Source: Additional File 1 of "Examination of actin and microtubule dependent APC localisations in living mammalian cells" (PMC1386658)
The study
The authors express human APC, the adenomatous polyposis coli tumour suppressor protein, fused to GFP in cultured mammalian cells. They use live fluorescence imaging, deletion constructs and cytoskeletal drugs to examine where the protein is found and how it behaves.

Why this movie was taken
It is part of the basic description of full-length GFP-APC in untreated cells grown at subconfluent density. The cells are COS-7 (monkey kidney fibroblast-like line), transiently transfected and imaged about 12-18 h later at 37°C. Low-expressing cells were chosen. The only marker is GFP-APC (full-length human APC, GFP at its N-terminus); microtubules, actin and cell membranes are not separately labelled. Single panel, widefield fluorescence, 63x oil lens, greyscale; contrast appears inverted, so darker means more GFP-APC. One frame every 5 s, 60 frames, so about 5 min in total. No clock or scale bar is visible in the frames supplied, and the scale is not stated.

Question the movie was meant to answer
Where in a subconfluent living cell is full-length GFP-APC found, what form does the signal take, and does it change over time?

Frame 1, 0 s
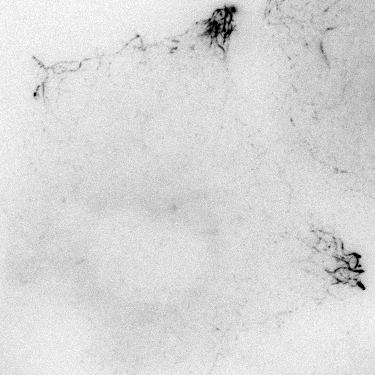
APC is a large tumour suppressor. Other work shows that it helps target β-catenin for destruction, and that it also binds microtubules directly through its C-terminal region, binds the plus-end protein EB1, and links to kinesin-2 motors. In migrating and epithelial cells, endogenous APC gathers near microtubule ends in protrusions, where it is thought to stabilise them and support polarity. The movie asks whether full-length GFP-APC does this in a living COS-7 cell, and how stable the pattern is.

At the start, this broad, flat cell has concentrated GFP-APC at a few places on its periphery. Two corners hold dense tangles of curved, looping filaments, thickest at the outermost tips and breaking into fine beads toward the cell interior. Finer threads and puncta run along the margin between the upper cluster and a branched corner. The rest of the cytoplasm carries only weak, diffuse signal, and the pale oval in the cell body is probably the nucleus, largely lacking GFP-APC. What appears to be a neighbouring cell has sparser short filaments and dots.

The bending filaments suggest APC coating the distal stretches of microtubules, though with microtubules unlabelled this is inference. A single frame cannot show whether the clusters are delivered, growing or anchored.

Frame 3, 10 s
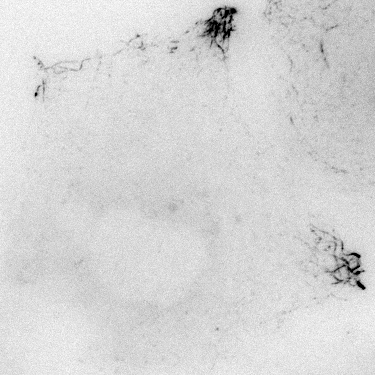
The GFP-APC clusters hold their places at the cell corners while the filaments inside them change shape within seconds. In the lower cluster, the thick tips at the cell edge barely move. Just behind them, the loop changes shape and neighbouring filaments shift and cross differently over the two 5 s steps, while the finer strands toward the cell interior also rearrange. The upper tangle keeps its outline as its internal strands shift.

This pattern fits APC riding on flexible microtubules that are held or crowded near the edge and buckled, probably by motor forces, polymerisation against the margin or actin flow. The frames do not separate these causes, and some apparent changes could be APC moving along or exchanging on the filaments.

Along the margin, the thin thread becomes slightly fainter and more beaded without a lasting break, and the bright spot at the branched corner persists. Neither main cluster clearly gains or loses APC over 10 s.

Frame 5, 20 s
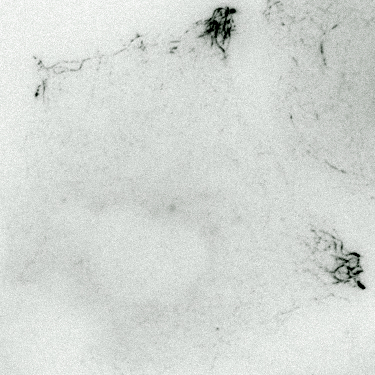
GFP-APC keeps its hold on the same corners while the filaments behind them go on bending. In the lower cluster, the thick tips at the cell edge stay nearly fixed, but the strands just inside cross differently and by 20 s outline a second rounded loop beside the first. Fixed ends with mobile shafts fit microtubules restrained at the margin and buckled behind it, though actin flow or APC redistributing along the filaments could contribute.

The upper cluster's inward tail also persists, so its strands are reshaped rather than replaced, while its outermost clump gets a little smaller. In the neighbouring cell, a beaded, kinked line of APC becomes a straighter, more continuous filament, perhaps as a microtubule straightens or comes into focus.

The marginal thread between the upper cluster and branched corner stays continuous, so APC holds along this filament too. The 20 s frame carries a slight overall tint, so very small changes in APC amount cannot be judged from it.

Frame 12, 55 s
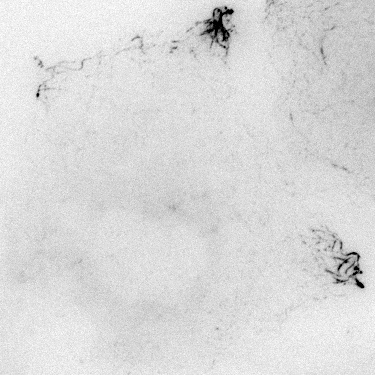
GFP-APC stays at the same corners, but the filaments carrying it are remodelled over tens of seconds. In the lower cluster, the two rounded loops open by about 40 s, and by 55 s the strands form a narrow, slanted loop with nearly parallel sides. The thick outer tip and the arch beside it hardly move, while a thick strand behind the tip lengthens inward around 40-50 s and then looks shorter. Small, dense APC spots also separate out along the edge from about 45 s. This could reflect bundling and sliding of microtubules behind a restrained edge, or APC redistributing along them.

In the upper cluster, APC strands draw together into a thicker central bundle. Its outermost clump shrinks to roughly half its initial signal by 55 s and the inward tail weakens, while diffuse cytoplasmic APC holds steady, so bleaching is an unlikely cause. APC may be drawn inward or lost from this outer edge, or the edge may leave focus. At the branched corner, a fine strand now runs inward beside the persistent bright spot. A faint spot beside the nucleus also persists, possibly at the centrosome, but no marker confirms this.

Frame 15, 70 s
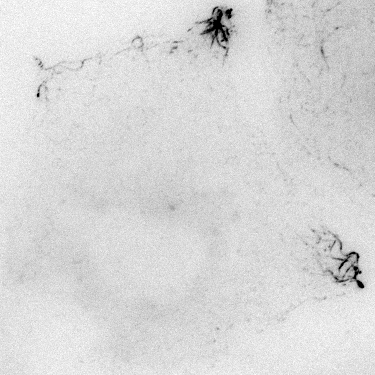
GFP-APC now traces tight bends along the margin as well as in the corner tangles. Between the upper cluster and the branched corner, an open hook curls into a small, nearly closed ring over about 15 s. One explanation is a microtubule buckling as it is pushed or pulled lengthwise while part of it is held; two filaments crossing could look the same.

At the branched corner, the fine inward strand fades while the bright spot stays put and the filament leaving it arches over. The spot therefore outlasts the strands that meet it, suggesting an attachment or accumulation site, though nothing here shows what holds it.

In the lower cluster, the slanted loop, arch and edge spots largely persist, so remodelling is slower than before. Its outermost tip looks rounder on a narrow neck, and inner strands join into a more continuous curve. In the upper cluster, the thick limb that joined the shrunken outermost clump to the core is broken by 70 s, leaving the clump nearly separate while other strands splay around the dense core. Its inward tail is clearer again, so that weakening was not lasting loss.

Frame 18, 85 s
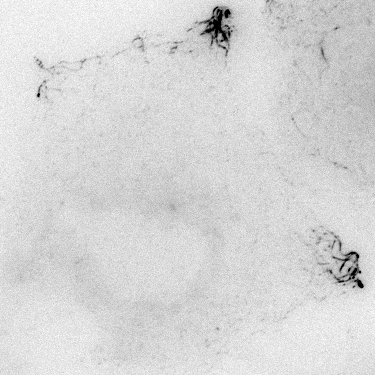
GFP-APC keeps its corner deposits while the fibres behind them go on changing in small steps, which separates stable peripheral sites from flexible filaments. In the lower cluster, the arch and slanted loop hold their outline. The strand running inward from the arch thickens and curves by 75-80 s, while the long curve at the loop's base breaks into shorter segments by 85 s. Microtubules flexing and sliding could do this, but APC redistributing along them, or small focus changes, could too.

The marginal ring stays nearly closed through 80 s, then looks like an open hook at 85 s, so the tight bend is probably reversible. That fits elastic unbuckling, though shifting filament overlap remains possible. At the branched corner, the arched filament leaving the dense spot becomes stronger and more continuous, gaining about a quarter in signal, as APC spreads along it or the filament comes into focus. The upper cluster's lower strands draw closer together around its stable core, with no clear net gain or loss of APC.

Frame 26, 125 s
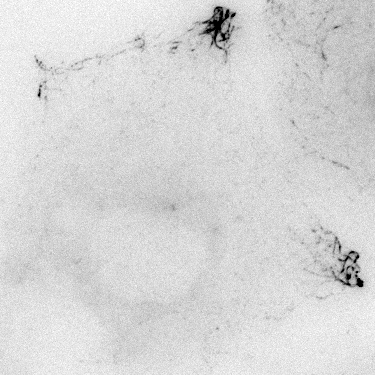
GFP-APC stays at the lower corner while its filament network is rebuilt behind the nearly stationary tip. The curve at the loop's base, broken at 85 s, is continuous again by 90-100 s, so that break was not lasting. The thick inner strands then shorten or fold into the cluster, and the slanted loop gives way to small, tight loops. By 120 s one of these encloses a dense spot just behind the tip. From about 110 s, fine, fairly straight strands fan inward from the base. Microtubules probably slide and bend against a restrained edge here, while APC may also spread along or concentrate on them.

In the upper cluster, the lower strands open into a rounded loop beside the core, and the detached outermost clump rejoins the core through a strand by 120-125 s. The wavy marginal thread near the branched corner flattens, as if slack or buckling were relieved, while the marginal hook closes into a ring again from about 100 s, so bending and release occur side by side on one margin. At the branched corner, the arched filament becomes a short, beaded rod, so this APC deposit changes form while keeping its place.

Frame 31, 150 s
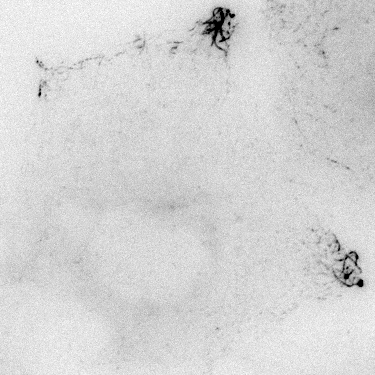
GFP-APC keeps its hold on the lower corner while the small, tight loops behind the tip open into one larger, rounded loop. The change is gradual: the loops are still crowded at 130-135 s, and from about 140 s the strands enclose a clearer space. The outermost tip and the dense spot behind it last throughout, so that spot outlives the loop that enclosed it at 125 s. It may mark a place where filaments are bundled or held, with the flexible microtubules between such points relaxing or being pushed outward. APC redistributing along the strands could contribute.

Toward the cell interior, the fairly straight strands of the fan give way to short, beaded segments, so this array lasted only tens of seconds. APC may have thinned along these strands, or the microtubules may have shortened or left focus. Beside them, separate strands come together into a smooth hook.

The upper cluster's strands shift around a stable core, and the branched corner keeps its beaded rod. Peripheral APC sites therefore still outlast their filament shapes.

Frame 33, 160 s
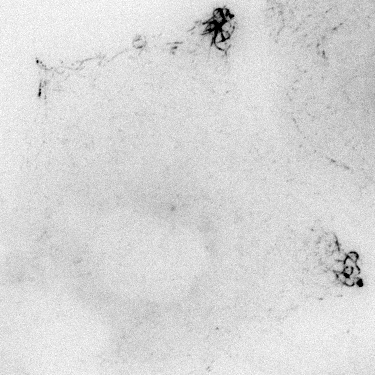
GFP-APC filaments coil and straighten at the same time within the lower corner, so no single pull or push on the whole cluster explains the remodelling. Behind the nearly fixed tip, a short strand beside the dense spot curls into a hook by 155 s and a small ring by 160 s, partly refilling the space that had just opened. The long curve at the cluster's base kinks and breaks into shorter segments, while the hooked strand toward the cell interior straightens. Local buckling and relaxation of microtubules probably explain this, though APC redistribution or shifting overlap could mimic some of it.

Along the margin, two facing arcs join into a clear, rounded ring at the place where a filament has been tightly bent for much of the preceding minute. This supports a bend that is sustained there and loosens only partly between rings, perhaps because the filament is held nearby. In the upper cluster, the lower strands enclose a rounder loop beside the stable core. The faint spot near the nucleus persists.

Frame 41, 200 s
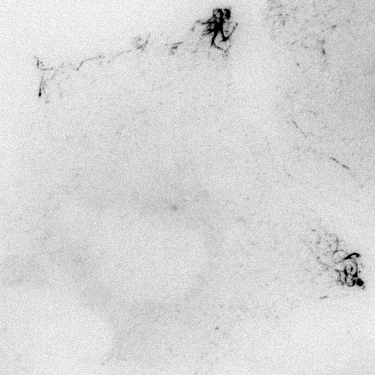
GFP-APC filaments uncoil at two marginal sites while those in the lower corner wind into tighter curves, so bending and release remain local. In the upper cluster, the rounded loop beside the stable core opens between about 180 and 195 s into a V with a fairly straight outer arm. The marginal ring holds until 180 s, then opens as its outer side becomes a straight strand, with curved remnants beside it. Both changes fit stiff microtubules springing straight once a restraint or compressive load eases, though shifting overlap could contribute. Nearer the branched corner, the marginal thread instead kinks sharply by 185 s.

Behind the nearly fixed lower tip, the small ring and dense spot rearrange into an elongated clump by 175-185 s, then nested curves by 195 s. The dense spot is therefore less lasting than I suggested. The arch flattens, and thin, rounded loops become clearer toward the cell interior, perhaps as microtubules buckle there. These inner strands lose about a quarter of their APC signal between 160 and 200 s while the edge deposits keep theirs, so APC is leaving them, or they are shortening or moving out of focus. At the branched corner, both the outer beads and the rod weaken, so this site holds less APC though it persists.

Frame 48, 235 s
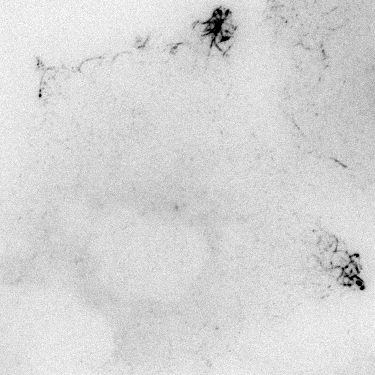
GFP-APC at the lower corner shifts from smooth nested curves to a compact, knotted mesh, while the site itself stays put. The long-lived arch is still a thick curved strand at 210 s, but by 220 s only a dense knob remains at its edge-side end, with thinner strands leading inward. Over the same period the nested curves break up into short, crossing segments joined by dense spots. Microtubules may have slid or folded into the cluster, APC may have left the arch's shaft, or a microtubule may have shortened and left its APC at the edge, as the authors report for puncta in other COS-7 cells; the frames cannot separate these. The outermost tip lengthens outward into two lobes by 225-235 s. The thin loops toward the cell interior largely persist, so this change is local.

In the upper cluster, the V's straight outer arm weakens and becomes beaded by 215-225 s, so that straightening was brief, while the dense patch at its base thickens and short strands surround the core. The marginal thread bows into separate shallow arches, and the rod at the branched corner becomes beaded. Even the most durable filament shapes are thus temporary, whereas the peripheral APC sites endure.

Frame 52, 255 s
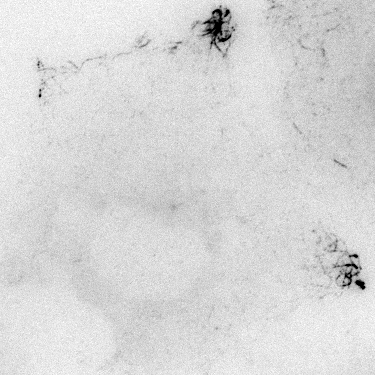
GFP-APC at the lower corner is drawn out of its knotted mesh into distinct strands and a ring, so that compact state lasted only tens of seconds. A thick strand running inward from the edge emerges by 245 s and is bold and nearly straight by 250-255 s, while a rounded loop near the tip becomes clear with strands crossing inside it. Microtubules probably slide apart and re-bend here, though APC redistributing along them could sharpen some strands. The tip condenses into a clump that by 255 s looks nearly separate from the mesh, so this edge deposit may not need heavily APC-coated filaments joined to it. The dense knob left by the arch also persists.

In the upper cluster, the dense patch resolves into a curved strand and the lower strands meet in a V below the core. Along the margin, the arch nearest the ring site flattens into a straighter thread by 245-250 s and a small, tilted ring is clear there at 250 s, a further case of local bending at this site. The kink nearer the branched corner persists and an oblique strand appears across it, so the margin does not relax as a whole. At the branched corner, strands between the deposits fade while the beads remain.

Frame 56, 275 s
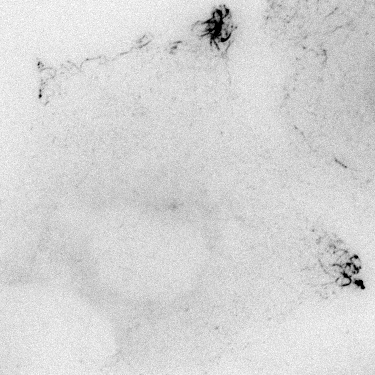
GFP-APC at the lower corner goes from a bold, straight strand to tight curls in about 10 s, while its anchoring sites stay put. The thick strand is still long and gently arched at 260 s, kinks and shortens by 265-270 s, and by 275 s is folded into small, dense curls along the edge. A microtubule bundle compressed lengthwise or pulled toward the edge would crumple like this, though APC could also have left the inner part of the strand.

The neighbouring ring loses its crossing strands and opens into a clear, wide hook with a dense patch on its upper side. A thin strand links the tip to the mesh at 265 s, so the tip's near separation was temporary. The dense knob left by the arch persists.

In the upper cluster, the V splays into separate strands around the stable core. At the branched corner, curved strands between the persistent beads return, so their earlier fading was reversible too.

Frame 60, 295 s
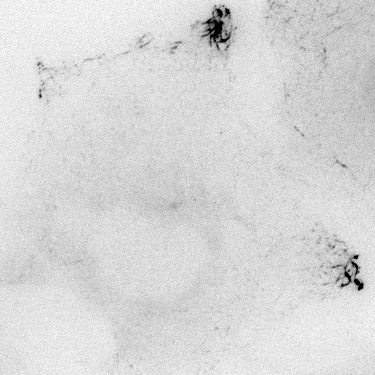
GFP-APC in the lower corner is drawn out of its tight curls into longer strands, so the crumpled state again lasts only seconds. Between 280 and 285 s the curls along the edge merge, and by 290-295 s they form a thick, smooth strand running from the persistent dense knob toward the tip. The wide hook narrows, while a curved inward strand straightens by 285-290 s and then looks weaker. Microtubules probably slide and unbuckle between held points, though APC moving along them could contribute. The thin interior curve, clear at 280 s, breaks into faint segments, and the tip stays lobed without leaving the edge.

The upper cluster keeps its core as loops round up at its outer end. The branched corner's curved strands fade again while its beads remain.

Over nearly five minutes, GFP-APC therefore occupies lasting peripheral sites whose filaments are continually reshaped. Its amount is less constant than its place: the upper cluster's outermost clump and the lower cluster's inner strands each end with half their starting signal or less, while the lower edge deposits keep most of theirs. Meanwhile the concave margin that lacks clusters draws gradually inward, by about a tenth of the nucleus's width. The frames show no clear delivery from the cell interior, though fast transport could be missed at 5 s intervals.

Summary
GFP-APC, probably bound along the distal stretches of microtubules, concentrates at a few sites on the COS-7 cell's periphery. Two corners hold dense filament tangles, while a branched corner and the thin margin between it and the upper tangle carry less. The cytoplasm has weak diffuse signal, the probable nucleus looks paler, and a faint spot beside it persists, probably the centrosome, where GFP-APC is known in other cells (PMC4880864). All three corners stay occupied from 0 to 295 s, but their filaments change over seconds to tens of seconds. In the lower corner, loops narrow by 55 s, tighten into small curls by 120 s, open by 150 s, collapse into a knotted mesh by 235 s, and are drawn out into strands by 255 s. They crumple at 275 s and extend again by 295 s. The upper cluster rearranges around a stable core, and a marginal ring forms and opens. Amounts also shift: the upper cluster's outermost clump loses about 60%, mostly in the first minute, the lower cluster's inner strands lose about half, notably around 160-210 s, and the lower part of the branched corner about 40%. Diffuse signal holds, so bleaching alone does not explain this. Microtubules buckling, sliding and shortening between held points would, though APC redistributing along filaments or focus could contribute.

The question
Full-length GFP-APC is found mainly in discrete peripheral clusters at cell corners, with thinner threads along one margin, fainter ones along the lower margin and weak diffuse cytoplasmic signal. It takes the form of curved, looping filaments, beads and dense edge deposits. The sites persist through 0, 55, 150, 235 and 295 s, but their internal shape differs in each of those frames, and the intervening frames show stepwise change. The movie therefore clearly answers location, form and change over time for this cell, and the pattern matches full-length APC in fibroblasts, where peripheral accumulation depends partly on EB1 and kinesin-2 (PMC4895226). It only partly explains the change: microtubules are unlabelled, the densest deposits are too saturated to quantify, and no clear delivery from the cell interior was seen. One main cell and a sparser neighbour cannot establish how general this is.

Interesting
1. Edge deposits outlast filaments. The lower tip persists, the arch shrinks to a lasting knob by 220 s, and inner strands fade while the edge keeps its signal. APC may be held at the cortex partly independently of its filaments, or left there by shortening microtubules. In a nocodazole-treated COS-7 cell from the same study, GFP-APC strands disappear within minutes while a dense edge clump remains, slowly shrinking and moving inward, which supports both microtubule-dependent strands and a more durable deposit. Moderate confidence. Test: image labelled microtubules and a membrane marker, and photobleach tips and shafts separately.

2. A marginal ring recurs at about the same place: it closes at 70-80 s, opens at 85-95 s, is present for most of 100-180 s, then opens, and a smaller, tilted ring appears at 250 s. A microtubule pinned nearby may buckle repeatedly, or filaments may simply cross. Low to moderate confidence. Test: image tubulin with GFP-APC at higher resolution, then inhibit myosin II or sever the filament by laser.

3. Not every margin gathers APC. The concave lower-left edge has no cluster and moves inward gradually through the movie, by about a tenth of the nucleus's width. APC may favour particular protrusions while this edge retracts, although the edge also sharpens, so a change in focus could exaggerate the movement. Confident of the absence of a cluster, moderately confident of retraction, low confidence in any link. Test: correlate membrane-marked edge movement with APC across many cells.

